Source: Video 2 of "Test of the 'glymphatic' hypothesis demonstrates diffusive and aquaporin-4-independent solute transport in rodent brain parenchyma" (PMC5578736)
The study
The authors inject fluorescent tracers into the brains of mice and rats and test whether solutes move through the brain tissue by diffusion or by convective flow, and whether heart and breathing pulsations or the water channel AQP4 matter.

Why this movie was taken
It is one of a set of photobleaching recordings made before and at different times after sudden cardiorespiratory arrest, caused by intravenous succinylcholine and then air. This one was taken immediately after arrest. An anaesthetised mouse was imaged by 2-photon microscopy through a cranial window, 60-80 µm below the cortical surface. Brightness (grey) reports 150 kDa FITC-dextran injected into the cortex to label the extracellular space. A laser bleaches a circular spot about 10 µm across, by about 30%; an arrow marks the bleached region. Single panel; the methods give a field of about 100 × 100 µm. No clock or scale bar is seen in the two frames checked; the frame interval is not stated. Genotype is not stated for this movie.

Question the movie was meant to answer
How does fluorescence in the bleached spot behave over time once heartbeat and breathing have stopped?

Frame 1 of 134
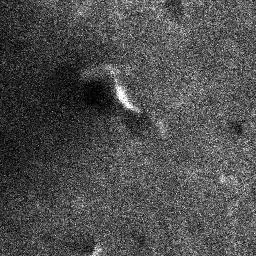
The extracellular space of the superficial mouse cortex is filled with 150 kDa FITC-dextran, which stays outside cells and so marks the narrow, winding gaps between neurons, glia and their processes. Those gaps are far too fine to resolve here, so the neuropil appears as a diffuse, grainy glow. The small dark patches are places the dextran cannot enter, probably cell bodies or vessels. The larger dark area edged by a bright, curved streak is probably a blood vessel with tracer collected in the space along its wall, although the frame alone cannot prove this. The tissue along one side is dimmer, through uneven tracer loading or shadowing by an overlying vessel.

In living cortex, solutes diffuse through these gaps, and it has been proposed that arterial and breathing pulsations also drive fluid through them. Bleaching a spot about 10 µm wide tests this: its recovery depends on unbleached dextran entering from around it. With heartbeat and breathing just stopped, recovery at a normal rate would argue against pulsation-driven transport. Slower recovery would be harder to read, since ischaemic cells can later swell and narrow the gaps.

No distinct bleached disc or arrow is visible yet, so this is probably the pre-bleach baseline; one still cannot show transport.

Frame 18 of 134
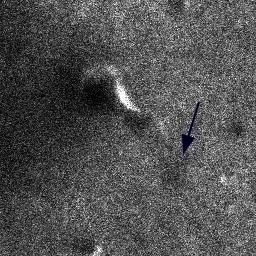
The laser has now destroyed the fluorescein on part of the dextran in one small patch of neuropil, so a dim, soft-edged spot lies just beyond the arrow tip where the extracellular glow had been even through frame 12. The dextran itself is still in the gaps. Bleaching therefore leaves its total concentration essentially unchanged and creates opposing gradients, with fluorescent molecules due to wander in and bleached ones out. The steady glow beforehand supports reading the first frames as the pre-bleach baseline.

The spot is present by frame 15 and perhaps slightly fainter at frame 18, which would fit early mixing by diffusion, but the difference is close to the noise. Its blurred edge could also come from the bleaching beam's own profile. No clear drift or one-sided smearing, which strong directional flow might produce, is visible yet. The dark cell- or vessel-like areas and the bright streak keep their shape and place, so no gross swelling or tissue shift is evident so soon after arrest.

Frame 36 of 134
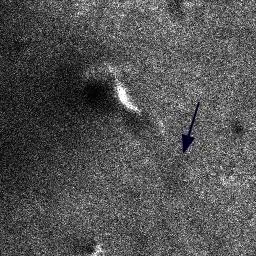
Fluorescent dextran is entering the bleached neuropil from the surrounding extracellular space while bleached dextran leaves, so the two populations are mixing. Relative to its surroundings, the spot beyond the arrow tip goes from about 29% dimmer at frame 15 to about 20% at frame 27 and 17% at frame 36. Recovery is therefore under way but still less than half complete, although the noise makes the spot look fainter by eye than it is. The change is already slowing, as expected for diffusion, where exchange weakens as the gradients flatten.

The spot also widens, from roughly 9 to 11 µm at half depth if the field is 100 µm, while its centre stays put to within about half a micrometre. Spreading around a fixed centre is what random movement predicts, whereas steady flow would carry the centre along. Slow flow or movement in depth could escape notice. The small dark patch nearby persists, so a focus shift alone is an unlikely explanation for the fading.

With heartbeat and breathing stopped, ongoing pulsations are evidently not required for this local exchange. Whether its rate is normal needs the pre-arrest recording. Gross tissue structure shows no sustained change.

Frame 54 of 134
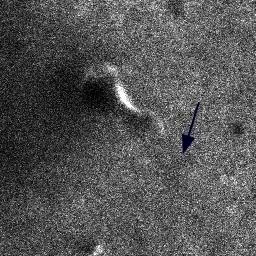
Exchange between the bleached neuropil and its surroundings has slowed, but the two dextran populations are not yet evenly mixed. The spot beyond the arrow tip is still about 12% dimmer than before bleaching, so roughly three fifths of the lost contrast has returned, and between frames 42 and 54 any gain is no larger than the noise. Faster early recovery followed by a slower phase is what diffusion predicts: each molecule keeps wandering, but as the gradient flattens, the numbers of fluorescent molecules leaving and entering the spot come closer together. The remaining dimness is probably bleached dextran still dispersing, since a substantial gradient remains, although a small poorly mobile fraction could contribute.

No displaced dim patch appears to one side, so there is still no sign of strong bulk flow. The probable vessel and its bright border vary slightly in outline, perhaps from small focus shifts. The whole neuropil has brightened by about 4-5% since the start. It does the same in the recording made before arrest, so this small rise is not evidence of ischaemic swelling, which would concentrate dextran in narrower gaps.

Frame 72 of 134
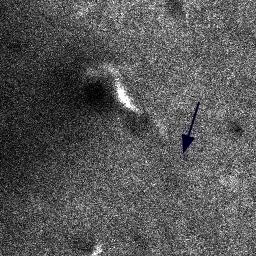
The extracellular dextran is still mixing slowly and has not reached a steady state. The neuropil beyond the arrow tip goes from about 12% to 9% dimmer than before bleaching between frames 54 and 72, bringing recovery to about two thirds. The gain over this stretch alone is scarcely larger than the drift of neighbouring tissue, so it is easy to mistake for a plateau by eye. A long, slow tail is expected of diffusion: as the bleached dextran spreads over a wider region, the remaining gradient becomes shallow and drives little net exchange. The leftover dimness is therefore better read as continuing dispersal than as trapped dextran.

The probable vessel and small dark patches stay in place with only slight changes in outline. The neuropil is now about 8% brighter than at the start, much as it becomes over the same stretch of the recording made before arrest. Marked ischaemic swelling is not evident, although subtle narrowing of the gaps could go unseen here.

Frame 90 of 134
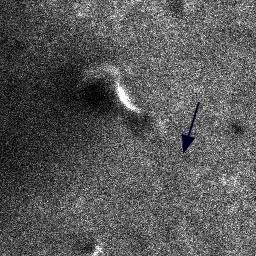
Fluorescent dextran continues to refill the bleached neuropil, which regains about another 4-5% of its original glow relative to its surroundings between frames 72 and 90. It is now only about 5% dimmer than before bleaching, so more than four fifths of the lost contrast has returned. This further gain shows that much of the dimness left at frame 72 was mobile bleached dextran still dispersing, not a trapped fraction.

The surrounding neuropil is also brighter, by about 10% since the start. More tracer reaching this depth, slow focus change or detector drift could cause that. Because the recording before arrest brightens by about the same amount, loss of heartbeat is not a likely cause. The recovery is seen relative to the surroundings, so this general rise does not create it.

The bright streak beside the probable vessel persists with only slight changes in outline. That does not exclude slow flow along the vessel, because an evenly filled space would look the same with or without it.

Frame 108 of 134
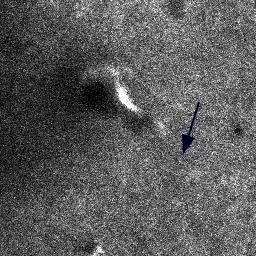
The extracellular dextran is now close to its plateau: the formerly bleached neuropil beyond the arrow tip changes little between frames 90 and 108. Averaged over this stretch it stays about 5% dimmer, relative to its surroundings, than before bleaching, although no single frame shows this clearly. The molecules are presumably still diffusing, but the gradient left is too shallow to move much net signal.

The bleach removed only about 30% of the signal, so a 5% remainder is about one sixth of the original loss. It could be bleached dextran that has yet to spread away, or a small immobile fraction. A similar remainder is left at this stage in the recording made before arrest, so it is not a sign of trapping caused by ischaemia.

The thin bright segment continuing along the probable vessel's border and the small dark patch near the arrow look crisper at frame 108, but both sharpen and blur repeatedly between frames. Slight focus shifts explain this better than tracer moving along the vessel or cells changing size. From about frame 99, the dark extension of the probable vessel becomes slightly darker relative to the neuropil.

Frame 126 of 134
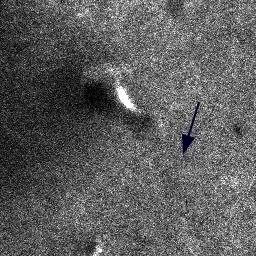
The extracellular dextran remains near its plateau, with no resolved net exchange: the neuropil beyond the arrow tip scatters around 95-97% of its original relative glow between frames 108 and 126. The short bright segment along the probable vessel's border brightens at frame 123 and fades again, so it shows no steady advance of tracer along the wall. The vessel's dark extension stays slightly darker relative to the neuropil, because the neuropil has brightened while the extension has not. That could mean slight widening of a space the dextran cannot enter, or a small shift in depth.

Near-complete recovery is what a small bleached volume should reach when it is connected to a much larger store of unbleached dextran, probably above and below the imaged plane as well as around it. The scale of the test limits what this shows. Over about 10 µm, diffusion can refill the spot before a slow flow carries it noticeably sideways, so the lack of drift argues against fast local flow only. Slow flow would matter more over longer distances, where diffusion becomes inefficient. Pulsation-dependence is better judged by comparing the recovery phase with that before arrest.

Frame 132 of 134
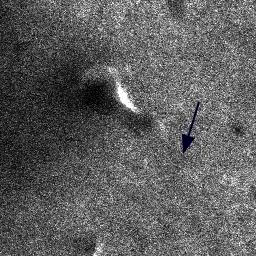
The extracellular dextran stays near its plateau, and the formerly bleached neuropil beyond the arrow tip averages about 4% below its original relative glow. The dark extension of the probable vessel remains a little darker against the neuropil than it was early in the movie. The main dark area barely changes and the one at the edge of the field does not grow, so this is at most a small local change in the vessel or its lining cells, and a slight shift in depth could also produce it.

Overall, after heartbeat and breathing had stopped, the spot regained about half its lost contrast by roughly frame 42 and more than four fifths by frame 90, spreading in place, and then levelled off. Diffusion explains this without a pump, because thermal motion continues without blood flow or ATP as long as the gaps stay open. The pace is close to that in the recording made before arrest. In other work, cardiac arrest eventually halves the extracellular volume and makes its paths more tortuous in mouse cortex (PMC3702576). The recovery here suggests that such narrowing had not yet taken hold. By contrast, a spot bleached 4 min after arrest recovers only about two fifths over the same number of frames.

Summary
The extracellular space of the mouse cortex is a network of narrow fluid gaps between cells, filled here with 150 kDa FITC-dextran. The glow was even through frame 12. By frame 15 the laser had bleached the fluorescein on some of the dextran, leaving a soft-edged spot about 9 µm across and 29% dimmer than before. Unbleached dextran then entered from the surroundings, probably including depths above and below, while bleached dextran left. The spot was 20% dimmer at frame 27, 17% at frame 36, 12% at frame 54, 9% at frame 72 and about 5% at frame 90, after which it changed little to frame 132. It widened around a fixed centre as it faded. Fast, then slower, exchange that spreads in place fits diffusion, which needs neither heartbeat nor ATP while the gaps remain open. The whole neuropil brightened by about 15-17%, as it also did before arrest, and the probable vessel and dark cell-like patches kept their places. Because the frame interval is unknown, these times cannot be converted to seconds.

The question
After heartbeat and breathing had stopped, the bleached spot recovered: about a third of the lost contrast had returned by frame 27, half by about frame 42, three fifths by frame 54, two thirds by frame 72 and about 85% by the end. The movie therefore answers clearly that recovery occurs, and shows that ongoing cardiac and respiratory pulsations are not required for exchange over about 10 µm. The spot faded in place, which fits diffusion and argues against fast local flow, but not slow flow.

The pace was close to normal. If the recordings share a frame interval, the time constant was 38 ± 4 frames here and 33 ± 4 frames before arrest. These cannot be told apart in one pair of recordings, and the slightly larger bleached spot here could account for much of the gap. The small dimness left at the end was also similar before arrest. Four minutes after arrest, in contrast, only about two fifths of the contrast returned over the same number of frames. Transport thus seems to fail with later swelling of the tissue, not with loss of the pulse itself. A modest slowing cannot be excluded from single recordings.

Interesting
1. Bright material lines mainly one side of the probable vessel and stays there from frame 1 to 132. It could be dextran in a perivascular space, or dextran taken up by perivascular macrophages, which do take up dextran from the fluid around mouse arterioles (PMC9259669). I am confident that it persists, but not of its identity. Labelling the vessel lumen and macrophages, then bleaching the streak, would help: free dextran should recover, while internalised dextran should not.

2. The dark extension of the probable vessel drops from about 67% to 62% of the neuropil's brightness from about frame 99, and stays there. This could reflect a change in vessel calibre or swelling of astrocyte endfeet; endfeet swell as arterioles constrict in spreading depression (PMC6594042). Confidence that the change is sustained is moderate, but a small shift in depth could cause it. Repeated z-stacks with lumen and astrocyte labels would test it.

3. The neuropil brightens only gradually, as it does before arrest, with no sudden jump. In the recording made 3 min after arrest, where the tissue swells, the glow nearly doubles, as expected if shrinking gaps concentrate the dextran. Its absence here suggests, with moderate confidence, that the gaps had not yet narrowed much. Repeated bleaching alongside measurement of extracellular volume by TMA⁺ iontophoresis would test this.

